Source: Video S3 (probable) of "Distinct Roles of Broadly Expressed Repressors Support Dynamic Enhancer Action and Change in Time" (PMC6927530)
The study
The authors film living early Drosophila embryos carrying a reporter driven by the sog_Distal enhancer, either wild-type or with binding sites for the transcription factors Su(H) and/or Run mutated, to test what each factor contributes.

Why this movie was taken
It is one of a set comparing enhancer versions. Which one is unsure: figure order suggests the mutated Run site, but mutated Su(H) sites, both, or wild-type are possible. Left: embryo, lateral or ventrolateral view, projected confocal stack; Nucleoporin-RFP (red) outlines nuclei, and MCP-GFP bound to MS2 RNA stem loops marks nascent reporter transcripts as small bright dots (pale here). Right: dots counted (x) against relative dorsal-ventral position (y, 0 to 1); solid red curve, smoothed distribution; vertical dashed red line, probably the 30%-of-maximum cutoff used to measure width. The blue, yellow, white and green point colours are not explained. Labels give nuclear cycle (NC11 to NC14b); scans were about 60-75 s apart, but no clock or scale bar is shown.

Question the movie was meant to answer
When, where along the dorsal-ventral axis, and in how many nuclei is this reporter transcribed as the nuclear cycles proceed?

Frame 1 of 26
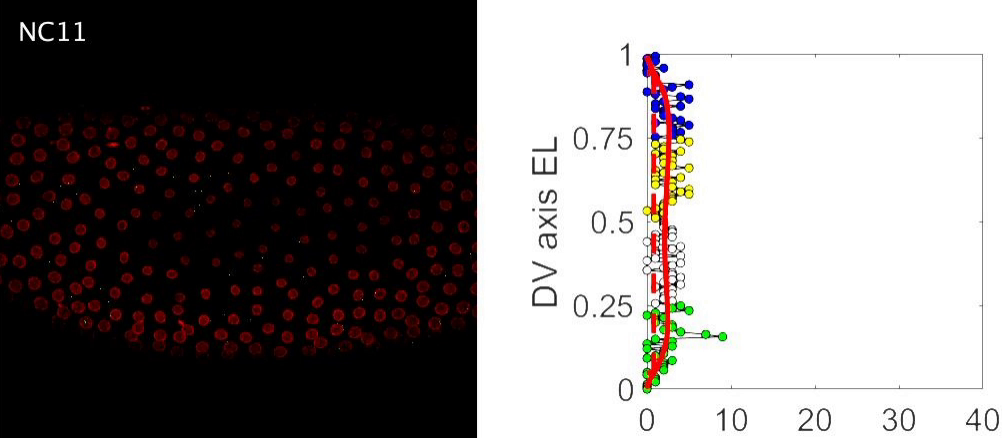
This is a syncytial Drosophila embryo: its nuclei share one cytoplasm and divide nearly in synchrony, with short interphases that limit how long a gene can be transcribed. From other work, maternal Dorsal protein forms a nuclear gradient, highest ventrally, and together with the pioneer factor Zelda activates *sog* in broad lateral domains, while Snail later excludes it from the mesoderm (PMC11993255). Su(H) and Run are broadly expressed factors thought to restrain the sog_Distal enhancer early; Run appears to switch to supporting it late in NC14 (PMC7417190). The experiment tests this by removing their sites, though which version is carried here is uncertain. Each active reporter gene makes MS2 stem loops that gather MCP-GFP into a dot at the transcription site, so a dot reports ongoing transcription rather than accumulated mRNA.

At NC11 the nuclei are probably early in interphase. Nucleoporin-RFP draws widely spaced envelopes, as expected after few divisions, but those at the center are smaller and fainter than those toward the ends, so they were probably the last to leave the previous mitosis. The reporter shows no clear dorsal-ventral domain yet. Dots are sparse and faint, and counts stay mostly at 0 to 5 along the whole axis, with one local rise to about 9 near 0.15. So soon after mitosis, little firing would be expected; some dots also lie between nuclei, so much of this level is probably detection background.

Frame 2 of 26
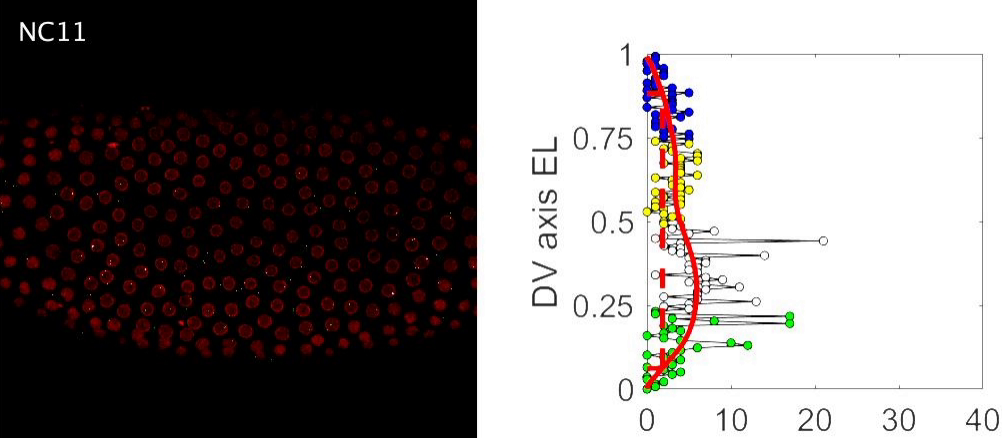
The NC11 nuclei have grown through most of their interphase, and the reporter now fires in a regional pattern. Bright MCP-GFP dots sit in or beside many nuclei between about 0.1 and 0.45 on the axis, where several counts reach 10 to 21 and the smoothed curve peaks near 6 around 0.3. Dorsal-ventral input is therefore already being read, probably because nuclei with more Dorsal, helped by Zelda, load polymerase onto the promoter sooner or more often. This fits position 0 being the ventral side: low positions correspond to the embryo's curved lower margin, and this group's lateral views conventionally place dorsal up (PMC7417190).

Central nuclei keep complete Nucleoporin-RFP rims at unchanged spacing, so no division has intervened. At both ends and along the ventral margin, however, the signal already fills the nuclei instead of rimming them, so these are probably entering mitosis first. The enhancer's window in NC11 is thus closing from the edges as its pattern becomes visible.

Above 0.5, counts barely move from 0 to 6, which strengthens the view that this level is largely detection background. The marked width, about 0.06 to 0.88, thus overstates the domain, since 30% of so low a peak falls within that background. Low counts between high ones are expected if nuclei switch on independently.

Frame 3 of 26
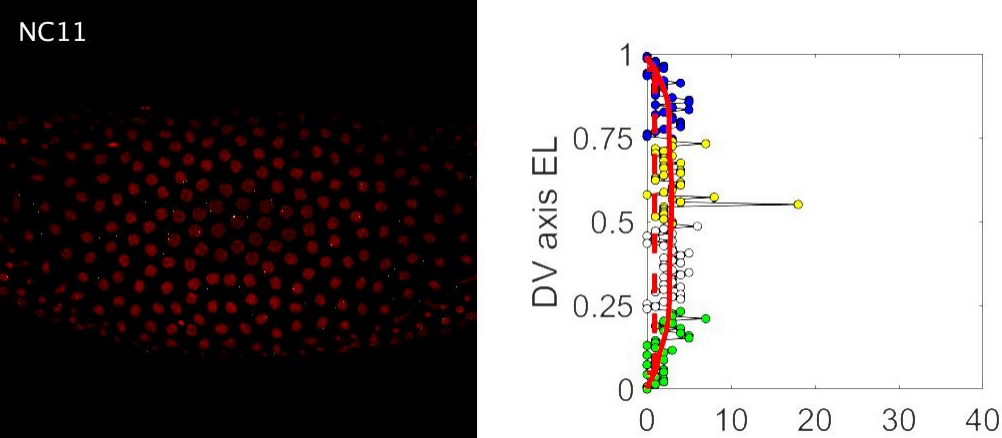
The nuclei are in the mitosis that ends NC11, more advanced toward the ends, and the reporter has largely shut off. In most of the embryo Nucleoporin-RFP no longer draws crisp rims but fills the nuclear bodies, as expected when nuclear pores come apart and envelopes open. At both ends and along the ventral margin the bodies are already smaller, dimmer and often elongated, probably around spindles. Since those regions were also first to fill in frame 2, mitosis is moving inward. Nuclear spacing is unchanged across the center, so division there is not complete.

Most MCP-GFP dots in the 0.1 to 0.45 region have gone. Counts there return to about 0 to 7, and the smoothed curve lies almost flat near 3. In other work, mitotic chromosome condensation halts polymerase and aborts unfinished transcripts. That probably explains a loss this abrupt better than repressor action, which need not coincide with the change in the nuclei.

The collapse supports frame 2's regional peak as real transcription and a count of about 3 as background. The isolated count of 18 near 0.55 has no comparably high neighbours, so it is not a new domain. NC11 thus gave the enhancer only a brief window to act.

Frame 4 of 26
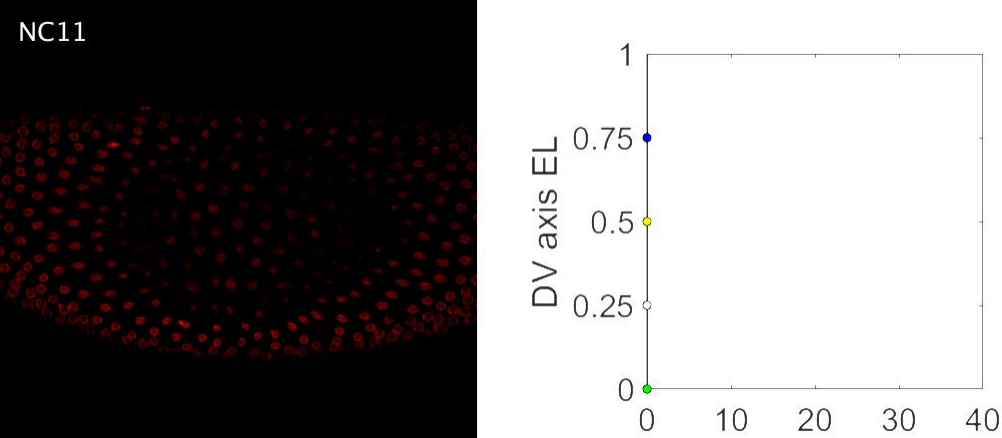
The mitosis that ends NC11 is now sweeping inward, so nuclei at every stage coexist. At both ends and along the ventral margin Nucleoporin-RFP forms small, closely packed rings, so daughter nuclei are rebuilding their envelopes. Inward of them lie elongated bodies, probably nuclei separating on their spindles, and at the center weak filled bodies whose pores have come apart. The order follows the previous two frames: the regions that filled first in frame 2 and elongated first in frame 3 are the first to hold daughters. In other embryos, mitotic wavefronts likewise move in from near the poles (PMC3813724). Focus may add to the central dimness but would not create denser daughters.

No clear MCP-GFP dots remain, consistent with mitotic silencing. However, the plot holds only four evenly spaced points at zero and no curve, so they look like placeholders. Since even the earlier background dots have gone, this frame was probably not scored, and its zeros do not measure enhancer activity.

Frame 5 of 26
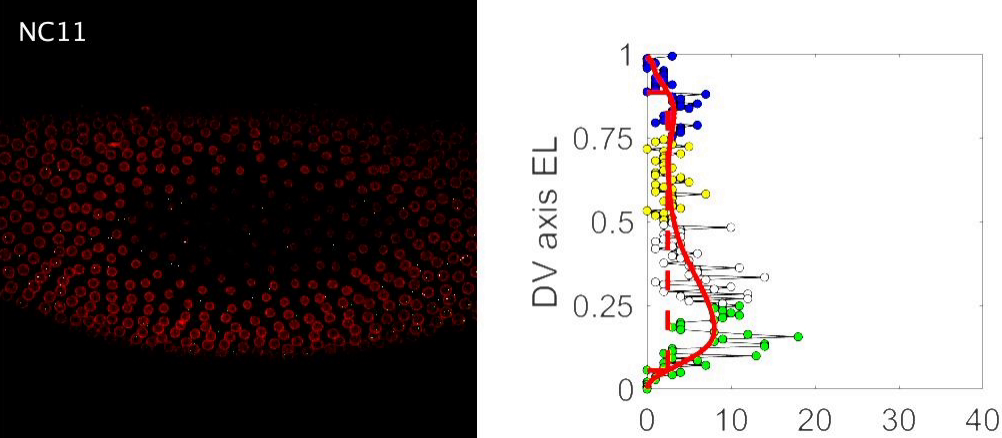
The daughter nuclei are completing the division from the edges inward, and the reporter has already restarted in those that finished first. Nucleoporin-RFP now draws small round envelopes, more closely packed than before mitosis, at both ends and along the ventral margin. The central nuclei are still tiny and faint, as expected just after mitosis. A division has thus occurred between frames all labelled NC11, so either this is early NC12 with a lagging label, or frames 1 to 3 were NC10.

MCP-GFP dots have returned mainly between about 0.07 and 0.4, with several counts of 10 to 18 and a smoothed peak near 8 around 0.18. The daughters therefore recover dorsal-ventral information soon after mitosis, probably as Dorsal re-enters nuclei and Zelda reopens the enhancer. In other embryos Zelda leaves mitotic chromosomes and returns rapidly at the end of mitosis (PMC6281682), and early genes fire about 3 minutes after division (PMC10415302).

The peak lies closer to 0 than in frame 2, perhaps because high-Dorsal nuclei fire first, with no ventral Snail exclusion evident yet. Earlier mitotic exit along the ventral margin could produce the same bias. Above 0.5 counts remain near background, so the marked width, about 0.06 to 0.88, is again inflated.

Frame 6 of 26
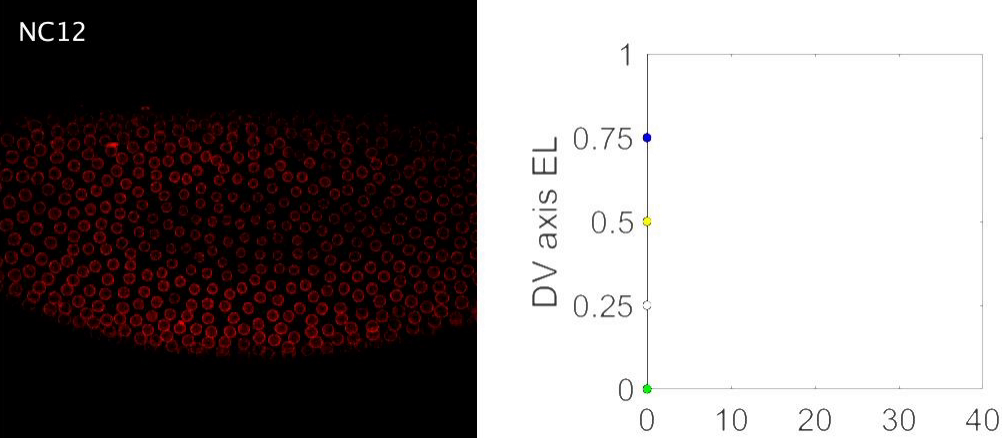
The nuclei are settling into NC12 interphase rather than dividing again. Nucleoporin-RFP now outlines slightly larger, complete round envelopes at about the same spacing as in frame 5, as expected when new daughter nuclei import protein and swell. The central nuclei, faint in frame 5, have caught up with those nearer the ends and lower margin. This favours the inward mitotic wave suggested in frame 4, although focus may contribute. The NC12 label with no intervening division supports frame 5 having been early NC12 with a lagging label, and frames 1 to 3 NC11.

No MCP-GFP dots are visible, and the plot again holds only four placeholder zeros. Intact interphase envelopes argue against mitotic silencing. Repressors would also be unlikely to remove even the scattered background detections everywhere at once, so this scan was probably not scored. It says nothing reliable about enhancer activity, and whether frame 5's early domain persisted must wait for the next counts.

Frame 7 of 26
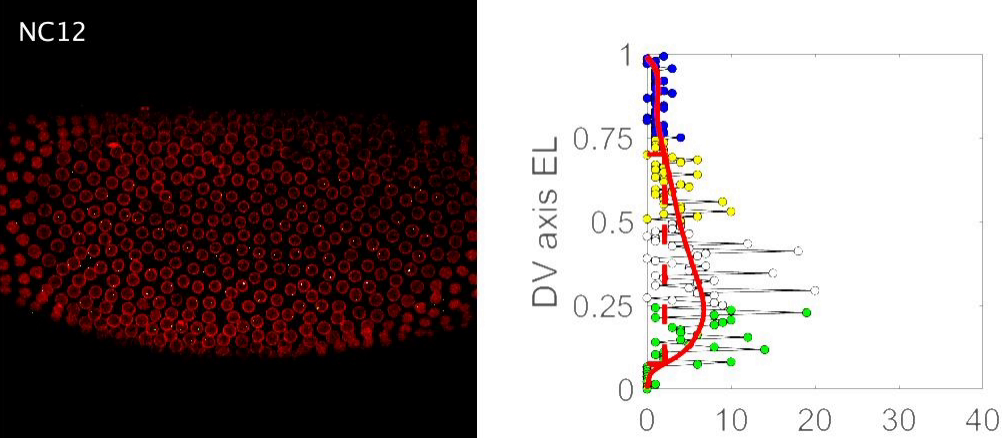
The reporter is firing in a graded lateral domain late in NC12, even as some nuclei begin to leave interphase. MCP-GFP dots mark many intact central nuclei, and counts reach 10 to 20 between about 0.1 and 0.45. The smoothed curve peaks near 7 around 0.23 and tapers dorsally, with a few counts near 10 beyond 0.5. The peak lies slightly more dorsal than in frame 5, which would fit lower-Dorsal nuclei activating later, though the shift is small.

Counts above 0.75 are now only about 0 to 4, so the marked width of 0.08 to 0.70 is more trustworthy than earlier ones. High and low counts still alternate, suggesting that nuclei fire independently. Below 0.07 counts are near zero, but the curve fell to zero there in frames 2 and 5 too, so poor sampling at the embryo's edge is more likely than Snail repression.

At both ends, further in at one of them, Nucleoporin-RFP fills the nuclei instead of rimming them, as at the ends in frame 2, so these are probably entering mitosis first. NC12 is thus set to end with the same inward wave as NC11, and most of its interphase has passed since frame 6.

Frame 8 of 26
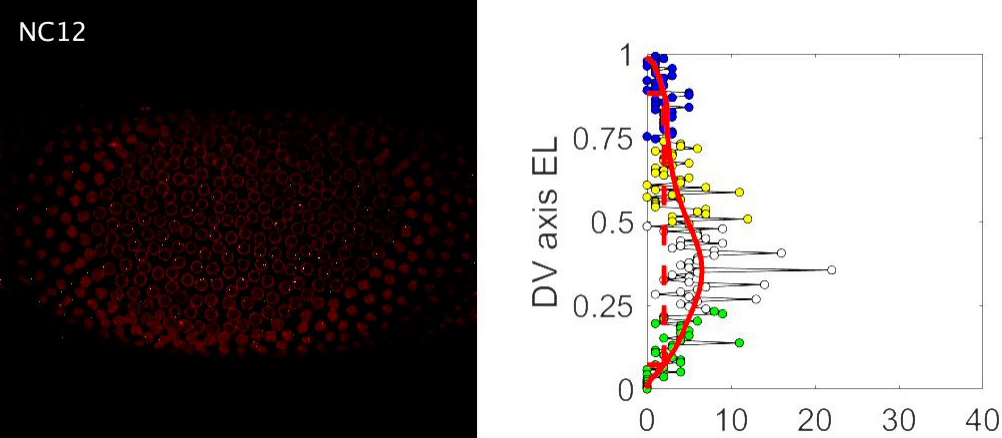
The reporter is still firing in NC12, mainly in the nuclei that mitosis has not yet reached. The smoothed peak stays near 7 while moving from about 0.23 to 0.36, as counts below 0.25 fall and the largest, about 22, appears near 0.36.

Nuclei with Nucleoporin-RFP filling their bodies now form a band that has moved inward from both ends and along the ventral margin, around a center of intact rings. Outside that band the nuclei are smaller and dimmer, as in the more advanced parts of the NC11 mitosis. This order makes an advancing wave of mitotic entry much likelier than a change of focus. The wave would silence the ventral nuclei first and so push the remaining activity dorsally: about two thirds of the resolved MCP-GFP dots now lie in the central part of the embryo. A few dots persist among the filled nuclei, so silencing there is incomplete or some are background. Early Snail repression could also lower ventral counts, but the coincident nuclear change makes it a less secure explanation.

Dorsal counts rise only slightly, yet the marked width grows to about 0.07 to 0.88, so that broadening probably reflects background.

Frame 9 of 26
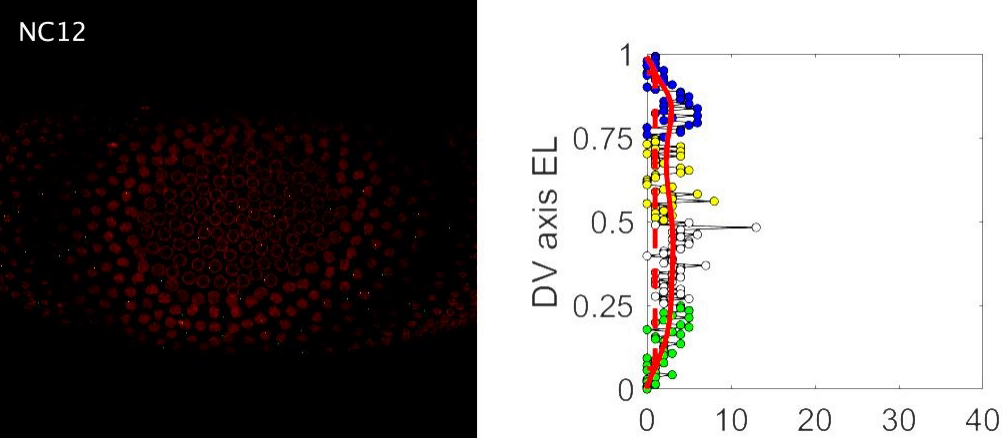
The reporter has largely shut down across the embryo as the NC12 mitosis spreads inward. The lateral peak seen in frame 8 is gone: the smoothed curve lies nearly flat near 3 and most counts are 0 to 6, the background level reached at the end of NC11. The lone 13 near 0.48 has no comparably high neighbours.

At the extreme ends Nucleoporin-RFP already draws a few small, closely packed rings, so the first daughter nuclei are rebuilding their envelopes there. Inward come nearly dark bands, then nuclei filled with Nucleoporin-RFP, and at the center a shrinking island of ringed nuclei. This ordered series shows a mitotic wave, since focus would not create denser daughters. Few MCP-GFP dots remain even among the ringed central nuclei, so silencing probably precedes visible envelope change. Chromosome condensation in prophase, known to begin before envelope breakdown, would explain that.

Loss across the whole domain favours mitosis over Snail, which would act only ventrally. The marked width, about 0.05 to 0.95, now measures background rather than an enhancer domain.

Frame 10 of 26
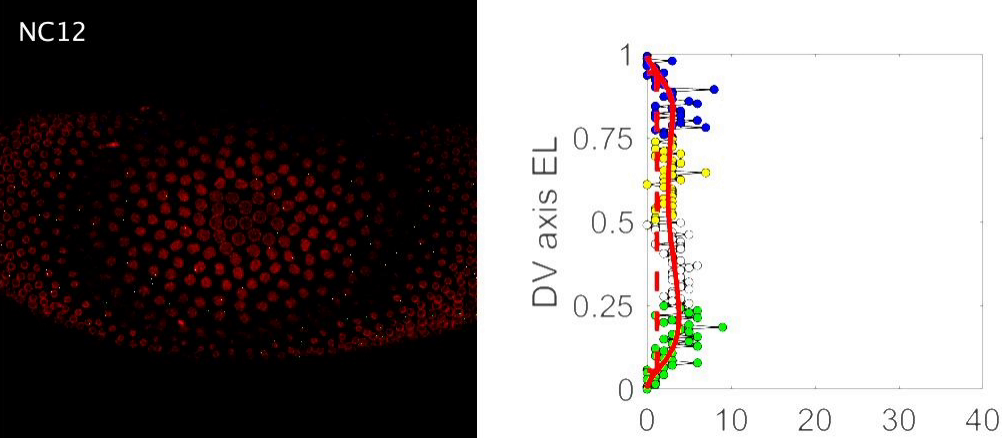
The daughters of the first nuclei to divide now occupy both ends of the embryo, while the center is only entering mitosis. Toward both ends and along the ventral margin, daughter nuclei have rebuilt their envelopes, seen as small, closely packed Nucleoporin-RFP rings far more numerous than in frame 9. Inward lies a nearly dark band, where nuclei are probably in mid-mitosis with dispersed pores. The central nuclei have mostly gone from rings to filled bodies, leaving only a few intact outlines. In other embryos, mitotic wavefronts move in from near the poles at a steady speed (PMC3813724); spreading Cdk1 activity through the shared cytoplasm is one proposed cause, mechanical signalling between nuclei another. The ends are thus already in NC13, despite the NC12 label.

The reporter remains essentially off: most counts are 0 to 6, and the smoothed curve stays near 3 to 4. Its slight rise around 0.2 might be early restart in daughters, but it is too small to separate from background, since many MCP-GFP dots lie between nuclei.

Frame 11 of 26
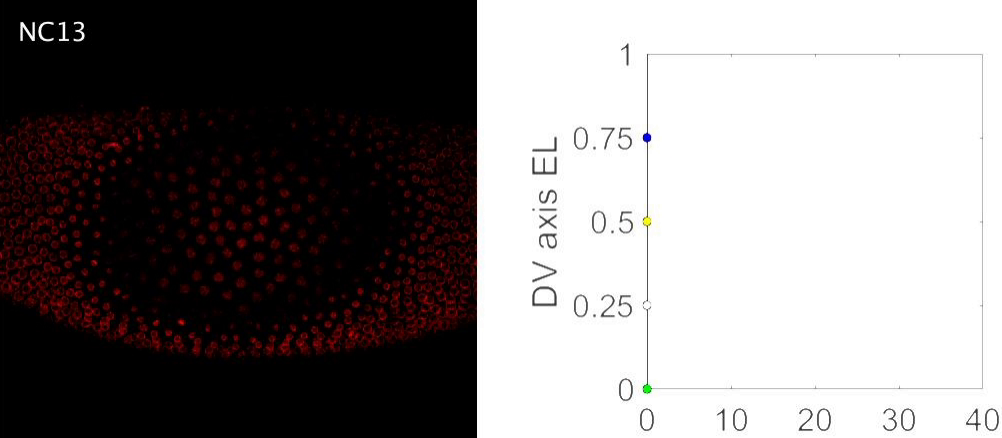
The mitotic wave has moved further inward, and the last central nuclei have now entered division. The intact Nucleoporin-RFP rings that remained at the center have become smaller, dimmer, irregular bodies, as expected when pores come apart. Around them, the nearly dark zone has spread inward as nuclei there lost their remaining signal. Behind it, daughter rings have become clearer and more numerous at both ends and the lower margin. The sequence across the embryo (filled, dim, dark, then small rings) is thus being repeated over time by individual regions, which a fixed focal effect would not produce.

The NC13 label therefore fits the ends and lower margin, while the center is still finishing NC12. Outer daughters gain a head start in interphase, so they could restart the reporter first.

No MCP-GFP dots are visible, but the plot again holds only placeholder zeros. Since even frame 10's background detections have vanished, this scan was probably not scored and cannot show whether outer daughters have resumed transcription.

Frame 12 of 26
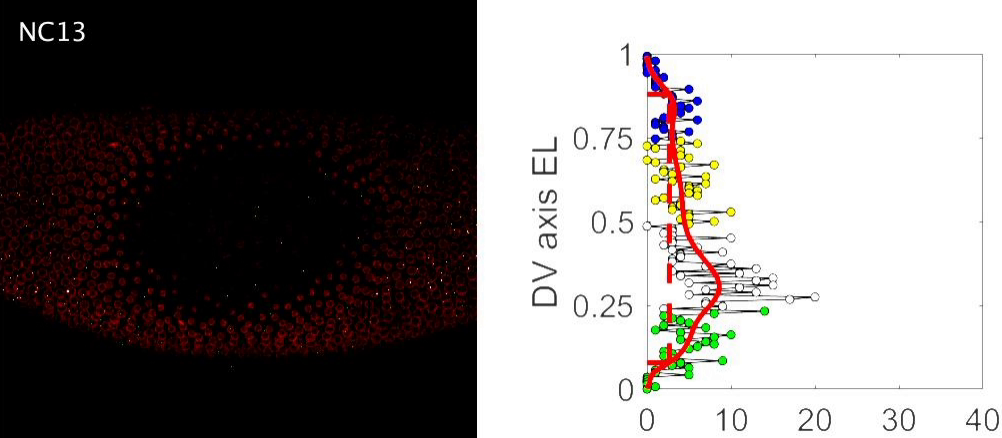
The daughter nuclei that finished mitosis first have restarted the reporter while the center of the embryo is still dividing. Bright MCP-GFP dots cluster in lateral nuclei at both ends, among re-formed Nucleoporin-RFP rings. The central nuclei have lost almost all of that signal, as expected in mid-mitosis with pores dispersed. This bears out frame 11's head-start prediction: each nucleus's time for transcription depends on when the mitotic wave passes it. The few dots in the dark center are probably background.

Counts reach 10 to 20 between about 0.23 and 0.38, and the smoothed curve peaks near 8 to 9 around 0.31. Because the central nuclei are silent, this understates how strongly the competent nuclei fire.

The ventral margin has also rebuilt its rings yet shows few dots, so frame 5's idea that high-Dorsal nuclei fire first is weakened. Early Snail repression, slightly later mitotic exit or poor edge sampling could explain this. The marked width, about 0.08 to 0.88, again includes dorsal background.

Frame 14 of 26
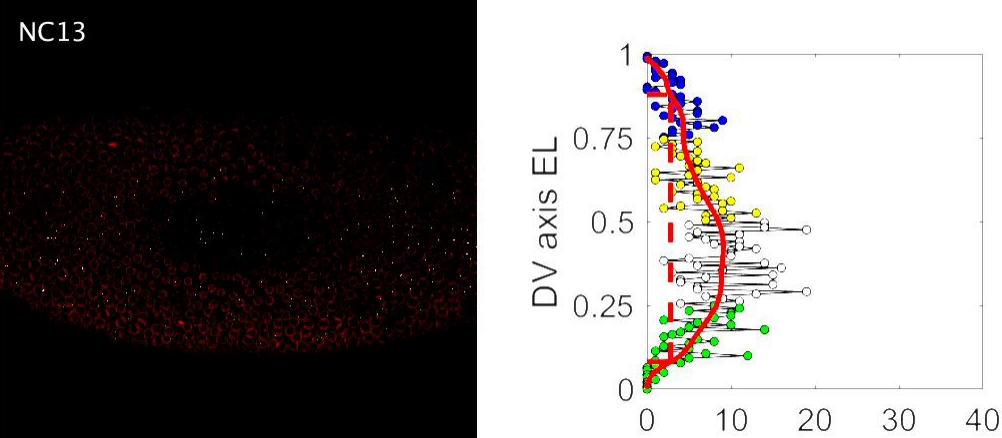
The mitotic wave is closing at the center, and as those last daughters return to interphase the reporter comes on in a broader band. Small Nucleoporin-RFP rings now occupy most of the formerly dark zone, leaving a smaller dim core. MCP-GFP dots cluster even in this core, so some nuclei probably resume transcription before enough nucleoporin has reassembled to show a clear rim, although focus could also dim the rims.

One scan earlier the activity still peaked ventrolaterally near 0.27. Now the smoothed curve forms a plateau near 9 from about 0.28 to 0.47, and counts between 0.5 and 0.65 often reach 5 to 13. The gap left by mitosis lay largely at these positions, so frame 12 underestimated the domain's dorsal extent as well as its strength. Slower activation by low-Dorsal nuclei may contribute.

Counts between 0.1 and 0.25 also rise, which favors late restart over Snail repression there. Dorsal of 0.75 the small rise may be background, and the marked width is unchanged.

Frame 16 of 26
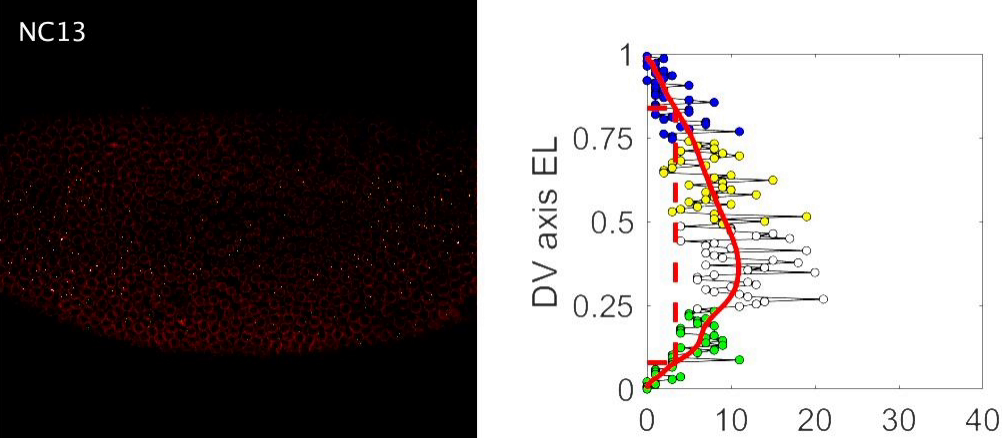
The whole nuclear layer has now entered NC13 interphase, and the reporter reaches its strongest lateral activity so far. Nucleoporin-RFP rings fill the formerly dark core, so the mitotic wave has finished and central nuclei can again sustain transcription. Counts dipped one frame earlier, with the smoothed peak near 7, although the nuclear envelopes were no dimmer and stayed intact. A brief dip without mitosis could be chance in firing or in how many weak dots were detected, and need not be a pause.

The smoothed curve now peaks near 11 around 0.36, and counts often reach 13 to 21 between 0.25 and 0.52. This peak replaces frame 14's plateau and declines gradually dorsally, as expected if nuclei with less Dorsal fire less often. Bright MCP-GFP dots remain about twice as dense toward both ends as in the center, probably reflecting their head start, although focus could contribute.

Ventral of 0.25 counts are mostly 3 to 9, a modest shoulder rather than silence, so any Snail repression there is incomplete. The marked width, about 0.08 to 0.84, narrows slightly, mainly because the higher peak raises its cutoff.

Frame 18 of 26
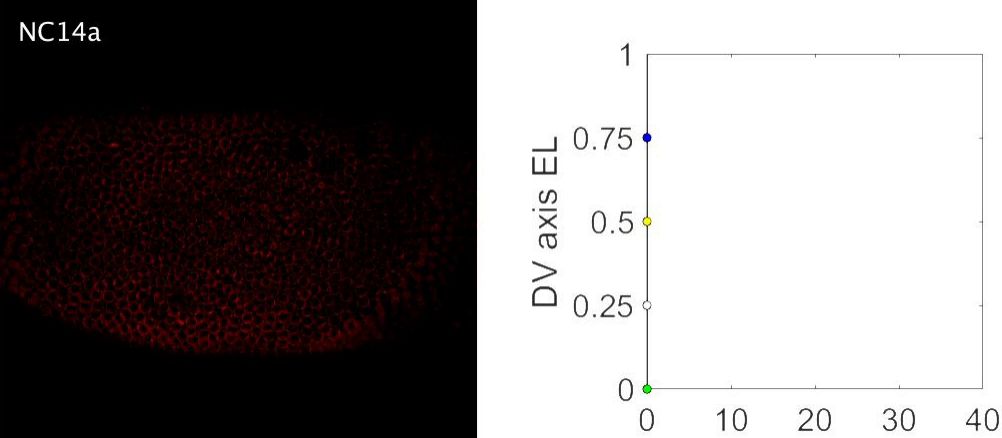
The nuclei are beginning the mitosis that ends NC13, again from the ends inward. Nucleoporin-RFP fills dim, blurred bodies at both ends and along part of the ventral margin, as expected when pores disassemble, whereas most central nuclei keep complete rings. One frame earlier only nuclei at one end's ventral corner were filled, so the change is spreading rather than fixed by the embryo's curvature. Ring spacing is unchanged and no denser daughter rings are evident, so the embryo has not yet divided and the NC14a label runs ahead of its nuclei.

The reporter was already weakening in that earlier frame, when the smoothed peak fell from about 11 to 7 without shifting along the axis. Nucleoporin-RFP was as bright as at the peak, so general dimming does not explain the loss. A drop across the whole domain fits chromosome condensation before visible envelope change better than ventral Snail repression.

MCP-GFP dots are now absent, even among ringed nuclei. The plot's placeholder zeros suggest an unscored scan, however, so complete silencing is not established.

